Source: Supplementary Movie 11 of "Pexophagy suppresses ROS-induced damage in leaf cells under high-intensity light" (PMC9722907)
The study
The authors use Arabidopsis thaliana plants, wild type and autophagy-deficient atg mutants, to ask how leaf cells deal with their peroxisomes in the light, and where autophagy-related markers sit relative to peroxisomes.

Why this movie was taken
It belongs to the time-lapse imaging of the marker GFP-2×FYVE (green), which binds the membrane lipid phosphatidylinositol 3-phosphate (PtdIns3P). Peroxisomes carry RFP-PTS1 (magenta); the grey background appears to be the bright-field image. The cells are leaf mesophyll cells, probably of the atg7(p4) mutant, although the genotype is not stated in the text available for this movie. Plants were probably adapted to normal white light (100 μmol m−2 s−1). Single panel, confocal microscopy, 60 frames; the printed clock (min:s) runs from 00:00 to 04:55, which fits one frame every 5 s. A scale bar is drawn but its length is not known to us.

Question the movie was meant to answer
Where is the PtdIns3P marker relative to peroxisomes, and does its position, shape or amount change over about 5 min?

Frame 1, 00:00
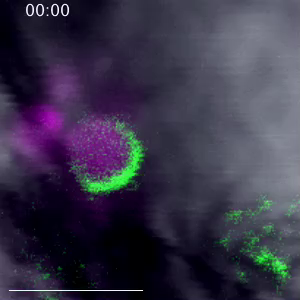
Leaf mesophyll peroxisomes import enzymes carrying a PTS1 signal, so RFP-PTS1 fills their matrix. In the light they process photorespiratory glycolate, producing hydrogen peroxide that catalase must remove, and oxidative damage is one likely reason for replacing them. In pexophagy, a cup-shaped phagophore encloses the peroxisome and delivers it to the vacuole. The VPS34 kinase complex makes PtdIns3P, which recruits proteins that help the phagophore grow; GFP-2×FYVE reports that lipid, which is also present on endosomes. If this is atg7, ATG8 cannot be joined to its membrane lipid, so early PtdIns3P-rich membrane could form while enclosure fails. The movie asks whether this lipid domain is stable or remodels within five minutes.

At the start, PtdIns3P is already concentrated on one side of a rounded peroxisome: the marker forms a thick crescent along somewhat under half of its edge, tapering at both ends, with only sparse signal elsewhere. The lipid is therefore polarized rather than spread around the organelle. The crescent could be a stalled phagophore pressed against the peroxisome or a patch of the peroxisomal membrane itself; this image cannot separate them. Neighbouring RFP-PTS1 bodies, blurred and probably out of focus, lack an obvious crescent, while irregular PtdIns3P patches away from peroxisomes are probably endosomal or vacuolar membranes.

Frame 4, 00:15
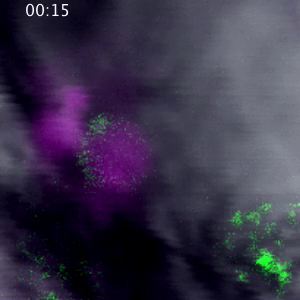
The PtdIns3P-rich membrane is changing its position on the peroxisome within seconds, most likely because the two are rolling together as one unit. The thick crescent thins by 5 s and is nearly gone from its original side by 10 s, when only weak marker rings much of the rim. By 15 s the remaining signal lies mainly on the opposite side, facing the neighbouring peroxisomes. A rigid cup turning above or below the optical section would give this sequence, and the loss would then be of membrane in view, not of lipid. Bleaching or a general focus shift is unlikely, since the PtdIns3P patches elsewhere stay bright.

The peroxisome also drifts away from its original site while its neighbours move alongside it, probably through myosin-driven transport on actin, which could supply the turning force. Lipid turnover or sliding of the membrane around the peroxisome remains possible. The peroxisome keeps its RFP-PTS1 matrix, so nothing here indicates completed enclosure or degradation.

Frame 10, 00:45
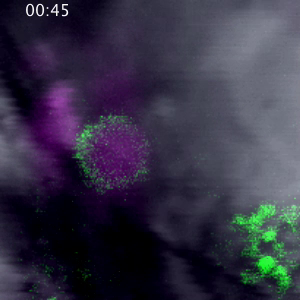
The PtdIns3P domain has settled: from 15 to 40 s it stays on the side of the peroxisome facing its neighbours, first gathering into a clearer crescent by 25 s, then shortening toward one end of that flank. The peroxisome itself barely travels, so the early turning was brief, and the lipid-rich membrane probably remains attached to it, though tilting slightly.

Between 40 and 45 s, the marker abruptly outlines nearly the whole peroxisome, still strongest on the neighbour-facing side. This resembles closure of a cup, but the distant PtdIns3P membranes brighten in the same step and the blurred RFP-PTS1 bodies change too, so a shift in focal plane is the likelier cause than a burst of VPS34 activity. The new section may cut across a cup so that it appears as a ring, or reveal weaker PtdIns3P around the rest of the surface. Only a ring that persists as the plane changes would favour real spreading; the matrix still holds RFP-PTS1.

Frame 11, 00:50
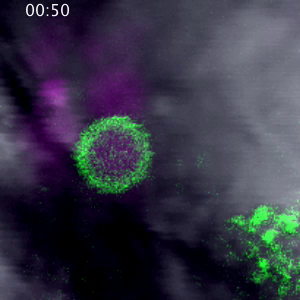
The PtdIns3P-rich membrane now appears all the way around the peroxisome: within 5 s the patchy outline has become a thick, continuous ring, including the flank away from the neighbours that was almost bare. The peroxisome has hardly moved, and its RFP-PTS1 signal inside the ring falls to about half. The stationary bright-field structure changes as much in this step as in the one before, and the distant PtdIns3P membranes brighten a little further, so the focal plane was probably still shifting.

The likeliest reading is therefore that the new section cuts a cup's wall all round as a ring, nearer the covered end, where less matrix lies in the section; faint marker over the middle would fit the cup's base lying out of focus. The cup may also have turned its axis toward the line of view, but this step alone cannot show that. Rapid PtdIns3P production or lateral spread around the whole membrane remains possible, though neither would change the bright-field image. A ring in one section does not show a sealed autophagosome, and the matrix still retains RFP-PTS1. A return to a one-sided crescent without another focal change would support rotation.

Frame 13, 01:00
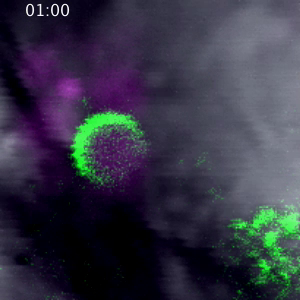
The PtdIns3P-rich membrane is one-sided again, so the ring was not lasting closure around the peroxisome. By 55 s the marker strengthens on the neighbour-facing flank while the opposite rim thins, and by 60 s it forms a thick, bright crescent over roughly half the edge, leaving the far side almost bare. This is the return that a turning cup predicts: its wall, cut all round a moment ago, is now seen in side view. Faint marker over the matrix suggests the cup is still somewhat tilted.

Lipid made on one flank and removed from the other could give the same pattern, but VPS34 and lipid phosphatases would have to act in opposite directions within 10 s. Sliding or gathering of an existing domain is harder to exclude. The crescent's extent resembles that at the start, suggesting a stable domain that reorients without growing. The distant PtdIns3P membranes change little, and the peroxisome, which shifts only slightly toward its neighbours, keeps its RFP-PTS1.

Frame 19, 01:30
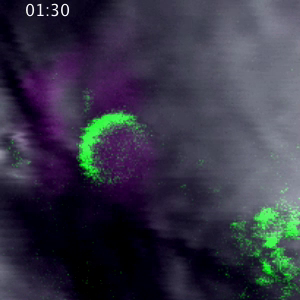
The PtdIns3P domain now holds its orientation: for 30 s the crescent stays on the neighbour-facing flank, covering roughly half the rim without extending at either end. The marker over the matrix and along the opposite rim becomes sparser, especially from 80 s, as expected if a tilted cup settles into a cleaner side view. Loss of a weaker lipid pool there could look the same. A stable, polarized membrane domain that neither closes nor spreads would suit a stalled phagophore in an atg7 cell, but 30 s is too short to show arrest, and a patch of peroxisomal membrane would also fit.

The surroundings remain mobile. A compact RFP-PTS1 body approaches the crescent by 65 s, then fades, probably leaving the focal plane, while small PtdIns3P puncta, perhaps endosomes, come and go nearby. The crescent moves with the peroxisome during its slight late shift away from the neighbours, supporting attachment; RFP-PTS1 remains inside.

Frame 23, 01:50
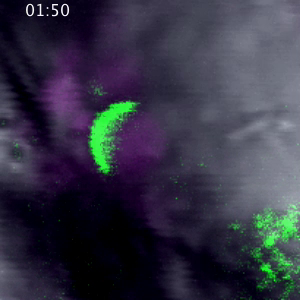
The PtdIns3P-rich membrane now sits as a clean, thick crescent on one flank of the peroxisome, which suggests a cup seen almost exactly from the side. The faint marker over the far rim and exposed matrix largely disappears by 95 s, while the crescent broadens by about a quarter by 100 s but keeps nearly the same tip-to-tip length. A tilted cup turning edge-on would clear the far side, since less of its wall is seen face-on. Lipid gathering into the crescent could look similar.

The crescent swings by a little under 10° by 95 s, then turns back past its starting orientation by 110 s, a reversal of about 20°, while the peroxisome moves about a fifth of its width. The unit is therefore rocking rather than rolling over as before. RFP-PTS1 matrix remains uncovered beyond its ends, with no sign of progressive enclosure. The residual fringe lies on the matrix-facing side, as a slight tilt would produce.

A weak PtdIns3P punctum appears to touch the crescent at 100 s but is separate again by 110 s, giving no evidence of fusion. The neighbouring RFP-PTS1 body shifts closer to the crescent's outer side.

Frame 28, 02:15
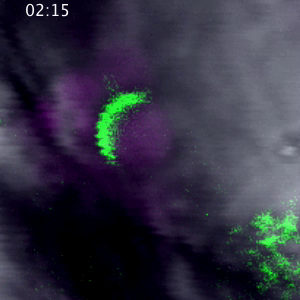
The PtdIns3P domain stays locked to one flank of the peroxisome, in nearly the same side-on orientation it has held since about 60 s. The pair rocks slightly at 125 s, when the crescent reaches a little further over one end. It then shifts a short way by 135 s with both crescent tips and the matrix moving together, which shows that the domain stays attached, although a round matrix without landmarks cannot exclude some sliding over the surface. The crescent becomes somewhat narrower but neither extends nor closes, so a small change of tilt or focus explains this better than lipid loss. About 75 s without growth fits a stalled phagophore more comfortably than before, but does not exclude slow growth or a patch of peroxisomal membrane.

The cell remains active: small refractile bodies in the bright-field image change place between frames, probably carried by streaming. The weak PtdIns3P punctum lingers beside the crescent without clearly merging, perhaps an endosome held nearby. The neighbouring RFP-PTS1 body changes shape, probably by moving through focus.

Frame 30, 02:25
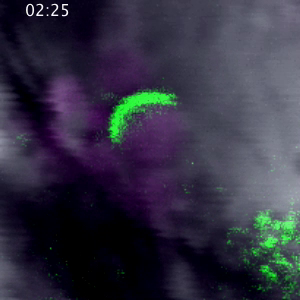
The PtdIns3P-rich membrane swings around the peroxisome's rim while keeping its extent, so it is reorienting rather than growing. Over 10 s the crescent turns by about 30°, in two steps of similar size: one tip advances along the rim while the other withdraws by a similar amount, leaving its length nearly unchanged. Growth of a phagophore should extend a tip without a matching retreat behind it. This turn lies mostly in the plane of view, unlike the earlier roll through a ring, and the bright-field image stays the same, so no change of focus is needed to explain it.

The peroxisome moves away from its neighbours by roughly a fifth of its width with the crescent still pressed to it, so the two remain joined. Uneven pulling by actin and myosin, or drag from streaming, could both shift and spin the pair. However, a round matrix has no landmark, so sliding of the domain over the surface fits too.

The weak PtdIns3P punctum does not turn with the crescent, consistent with a separate membrane. RFP-PTS1 remains exposed beyond both tips.

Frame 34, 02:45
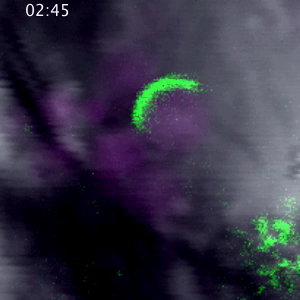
The peroxisome and its PtdIns3P-rich membrane now travel as one unit, and the turn seen just before has stopped. They pause until 150 s, advance by 155 s, hold or slip back slightly by 160 s, then jump again by 165 s, covering a little under half a peroxisome width in all. Such stop-and-go movement fits intermittent myosin pulling on actin, although streaming drag could contribute.

The crescent rocks by less than 10° around 155 s and returns, ending with almost the same orientation and span. Its coupling to the peroxisome therefore survives being moved, which argues against a loosely apposed endosome, but fits both a stalled phagophore and a patch of peroxisomal membrane. It broadens with a matrix-facing fringe, then thins by 165 s, probably through tilt or focus, because neither tip extends.

A gap opens between the peroxisome and an adjacent RFP-PTS1 body, which becomes more distinct. The weak PtdIns3P punctum beside the crescent does not follow it, so it was probably not firmly attached.

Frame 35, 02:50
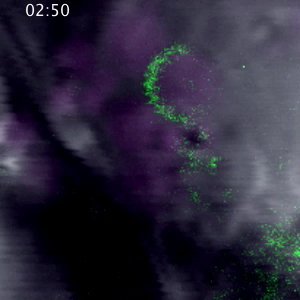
No change in the peroxisome or its PtdIns3P-rich membrane can be read at this time point. The image printed 02:50 is not from this moment: it repeats, grain for grain, the one printed 04:15, so it is a misplaced copy from later in the recording. The apparent jump of the peroxisome by about two-fifths of its width, the swing of the crescent, its dimmer and grainier look, the shift of the neighbouring RFP-PTS1 bodies and the faded distant PtdIns3P membranes all come from that substitution.

They therefore give no evidence for streaming, rotation, phagophore growth or loss of lipid between 165 and 170 s. The weak PtdIns3P patches in a chain beyond one tip, around a small dark body, also do not belong here.

The last reliable view, at 165 s, remains a thick crescent over about two-fifths of the rim on one flank, with RFP-PTS1 exposed opposite it. The system's real state at 170 s was either not recorded or not shown.

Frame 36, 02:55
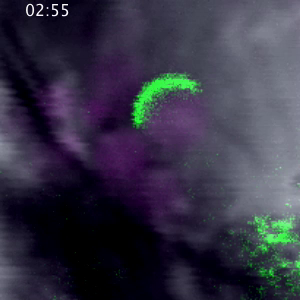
The PtdIns3P-rich membrane and its peroxisome are almost exactly where they were at 165 s. The crescent has turned by only a degree or two, covers the same two-fifths or so of the rim, and is as dense as before, while the peroxisome has moved by less than a twentieth of its width. Since the image between them, printed 02:50, is a misplaced copy from later in the recording, the apparent jump, dimming and recovery are not events in the cell: the peroxisome simply paused for these 10 s.

The distant PtdIns3P membranes are also unchanged in strength, and the adjacent RFP-PTS1 bodies are nearly in place, so the surrounding cytoplasm was fairly quiet too. A pause of this length fits the stop-and-go movement seen since 145 s, as expected if transport along actin is intermittent.

The marker fringe over the matrix fits a slightly tilted cup. Neither tip has extended and RFP-PTS1 remains exposed opposite the crescent, so the domain continues to hold its shape; a stalled phagophore or a patch of peroxisomal membrane would both do so.

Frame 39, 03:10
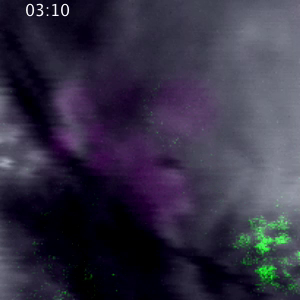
The PtdIns3P-rich membrane almost disappears from view over 15 s, while the peroxisome remains. The crescent thins at 180 s, as the peroxisome moves by about a fifth of its width, turns sparse and grainy by 185 s, and by 190 s leaves only specks along the neighbour-facing flank. It fades along its whole arc rather than retreating from one end, so in-plane sliding does not explain it.

The loss has two parts. Until 185 s the bright-field image is steady, yet the marker on the rim falls to less than a tenth of its strength at 175 s, so the peroxisome itself probably tilted or moved in depth: its RFP-PTS1 matrix meanwhile appears as a fuller, rounder disc, as if cut through its uncovered part. By 190 s the stationary bright-field structure changes as well, so a shift of the focal plane probably removed the rest. The distant PtdIns3P membranes stay bright, which argues against bleaching or a general loss of lipid. Local removal by phosphatases, or detachment of the domain, remains possible for the first part; a quick return would favour tilting.

At 185 s weak marker reaches further around the rim, with a patch beyond the crescent's end, perhaps the tilted cup's edge or a nearby endosome. Neighbouring RFP-PTS1 bodies look rearranged at 190 s, but the new focal plane may account for that.

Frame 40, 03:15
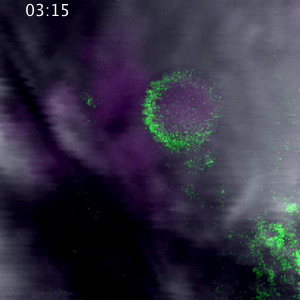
The PtdIns3P-rich membrane is back on the peroxisome within 5 s, so its near-disappearance was a passing change of view, not lasting detachment or removal of the lipid. The crescent reappears over roughly half the rim, still partly facing the neighbours, but its middle now lies some 60–85° further round than before the fade, and its signal is less than half that at 175 s. Thinner, grainy marker continues around most of the far side.

The peroxisome barely moves in the plane, but the bright-field structure, including the stationary cell edge, changes sharply, and the neighbouring RFP-PTS1 bodies and distant PtdIns3P membranes change with it. The focal plane therefore shifted again, and the new section probably cuts a different level of an obliquely placed cup, which could make it face another way without any rotation. Some real turning during the fade is also possible. This resembles the partial ring at 45 s, which also accompanied a focal change, so it is weak evidence for closure. Rapid lipid resynthesis is possible but less likely.

Faint PtdIns3P patches lie beyond one end of the crescent, perhaps endosomes at this depth. RFP-PTS1 still fills the centre, so the matrix persists.

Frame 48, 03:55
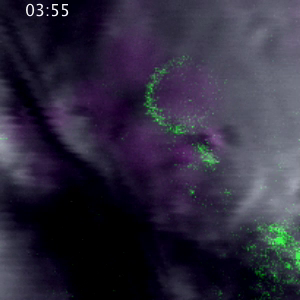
The PtdIns3P-rich membrane returns to a one-sided crescent, so the partial ring at 195 s was not closure around the peroxisome. The marker along the far rim and over the matrix thins by 210 s and is mostly gone by 220 s. By 230 s a narrow crescent covers roughly half the rim, as expected if a tilted cup turns back to side view. It flickers in strength, sparser at 220 s, crisp at 230 s and thinner again at 235 s, which fits small changes of depth better than repeated lipid turnover. Neither tip extends steadily, and RFP-PTS1 still fills the exposed side.

The peroxisome moves about a fifth of its width with the crescent attached. Beyond one tip, the weak PtdIns3P patch becomes compact and brighter from 220 s as RFP-PTS1 signal appears beside it, followed by a small dark body. The patch may be an endosome or a domain on another peroxisome, carried into focus by streaming; it remains separate from the crescent, so nothing shows it feeding membrane to the cup.

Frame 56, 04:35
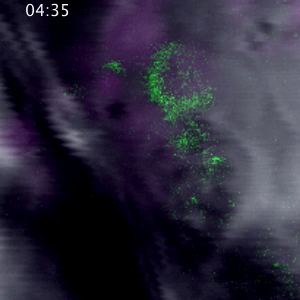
The PtdIns3P domain first holds steady, then is probably cut at a new depth. Through 265 s the crescent keeps to the neighbour-facing flank over roughly two-fifths to half the rim, riding with the peroxisome as it shifts by about a quarter of its width and slips partly back; its lower part becomes denser at 260–265 s without either tip clearly extending. A small focal shift at 245 s cuts the distant PtdIns3P signal by more than half without much change at the peroxisome. By 270 s the marker becomes a broad, grainy band over some three-fifths of the rim, with more of it over the matrix, and stays so at 275 s.

Phagophore growth could lengthen the band but would not alter everything else: the distant PtdIns3P membranes almost vanish, the bright-field structure changes more than at any earlier genuine step, and an RFP-PTS1 neighbour sharpens. The section probably now cuts the cup's wall obliquely, nearer its base, which also fits the RFP-PTS1 signal inside falling to less than half.

Other PtdIns3P membranes enter view: a grainy patch now lies just beyond the cup, where weaker patches had flanked a small dark body, and a new compact patch sits among the neighbouring RFP-PTS1 bodies, either an endosome or a domain on another peroxisome. Apparent contact with the cup does not show fusion.

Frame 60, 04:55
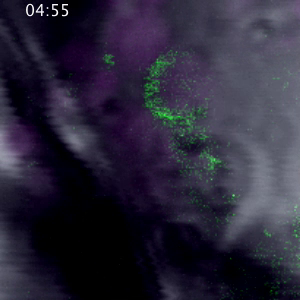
The PtdIns3P-rich membrane ends the movie as it began, a one-sided crescent on the peroxisome, so the broad band was another passing view rather than growth. The band persists to 285 s, turns grainier at 290 s with more marker over the matrix, then narrows by 295 s to about half the rim. RFP-PTS1 fills the exposed side more clearly, and some distant PtdIns3P membranes return, as expected if the section moves back toward the organelle's middle.

The neighbouring patch changes in the same step, from a filled oval to a broken rim around a dark centre lacking RFP-PTS1. It is probably a separate endosome or small vacuole, first cut near its surface and then through its interior. It now seems to touch the cup, but nothing shows fusion.

Over five minutes the domain turned and tilted without lasting enclosure or net growth. That fits a stalled phagophore if this is atg7, but a patch of peroxisomal membrane is not excluded.

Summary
Leaf peroxisomes carry out photorespiratory reactions and risk oxidative damage; in pexophagy, a cup-shaped phagophore encloses them for delivery to the vacuole. VPS34 makes PtdIns3P, which helps recruit proteins for phagophore growth. GFP-2×FYVE reports this lipid, which also marks endosomes.

At 00:00, one RFP-PTS1-filled peroxisome carries a thick PtdIns3P crescent along somewhat under half its rim. The domain almost leaves view by 00:10 and reappears mainly on the opposite side by 00:15, in an unchanged focal plane, probably as a cup rolling with the peroxisome. A focal shift between 00:40 and 00:50 accompanies a ring, which becomes a crescent again by 01:00 without further focal change. The crescent then mostly faces the neighbouring peroxisomes and turns by about 30° between 02:15 and 02:25, while streaming or myosin transport moves the pair until about 03:00. The frame printed 02:50 is a misplaced copy of 04:15 and reports nothing about that moment. The marker fades from 03:00, nearly vanishes at 03:10 and returns, weaker and turned, at 03:15, so lasting loss of the domain did not occur; focal shifts contribute at 03:10 and 03:15. Another focal shift at 04:30 shows a broad band that narrows by 04:55. Neither lasting enclosure nor clear net growth appears. A stalled phagophore would fit atg7, but that identity is inferred.

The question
Partly answered. The PtdIns3P marker lies on one flank of a peroxisome, clearest at 00:00, 01:00 and 02:25, and also on separate membranes elsewhere. Its position changes: the best evidence is the switch of sides by 00:15, the ring turning into a crescent by 01:00 and the 30° turn by 02:25, all without a focal change. Its underlying shape probably does not: crescents of about two-fifths to half the rim return after the ring (00:50), the near-loss (03:10) and the broad band (04:30–04:50), and the tip-to-tip length stays nearly constant from 01:00 to 02:45. Amount is unresolved. The signal on the rim at 04:55 is about a fifth of that at 01:00, but the focal plane differs, and one section cannot separate lipid loss from tilt, depth or gradual bleaching; the distant membranes also lost nearly half their signal between 00:55 and 02:45 in a steady plane. The movie follows one peroxisome clearly, without a wild-type comparison, and cannot distinguish a phagophore from a peroxisomal membrane patch. In the study's wild-type ATG18a-GFP movie, marker surrounds a peroxisome for over 20 s; here a full ring lasts only 5–10 s, although marker and cell differ.

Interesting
1. The domain stays confined for minutes. Lipids in a continuous membrane usually spread within seconds, so this favours a separate cup or a protein scaffold. Moderate confidence. Test with FRAP, two-colour imaging with ATG18a or ATG8, and correlative electron microscopy; adding a VPS34 inhibitor would show whether continued synthesis maintains it.

2. After early rolling, the crescent mostly faces the neighbouring peroxisomes, despite swings and transport. A tether, perhaps to endoplasmic reticulum or another organelle, might restrain rotation; chance is possible, and focal shifts blur its later orientation. Low confidence. Test by fast volumetric imaging with ER and actin markers, with and without latrunculin, across many peroxisomes.

3. From about 03:45 a small dark body flanked by PtdIns3P patches often lies just beyond one end of the cup, and at 04:55 a broken PtdIns3P rim surrounds a dark centre there that lacks RFP-PTS1, apparently touching the cup. It is probably, though not certainly, the same body. It could be an endosome or small vacuole meeting the phagophore, or a chance neighbour. Contact is uncertain and fusion unsupported. Test with endosomal (RabF2) and tonoplast markers, longer three-dimensional movies, and contact frequency in wild type and atg mutants.

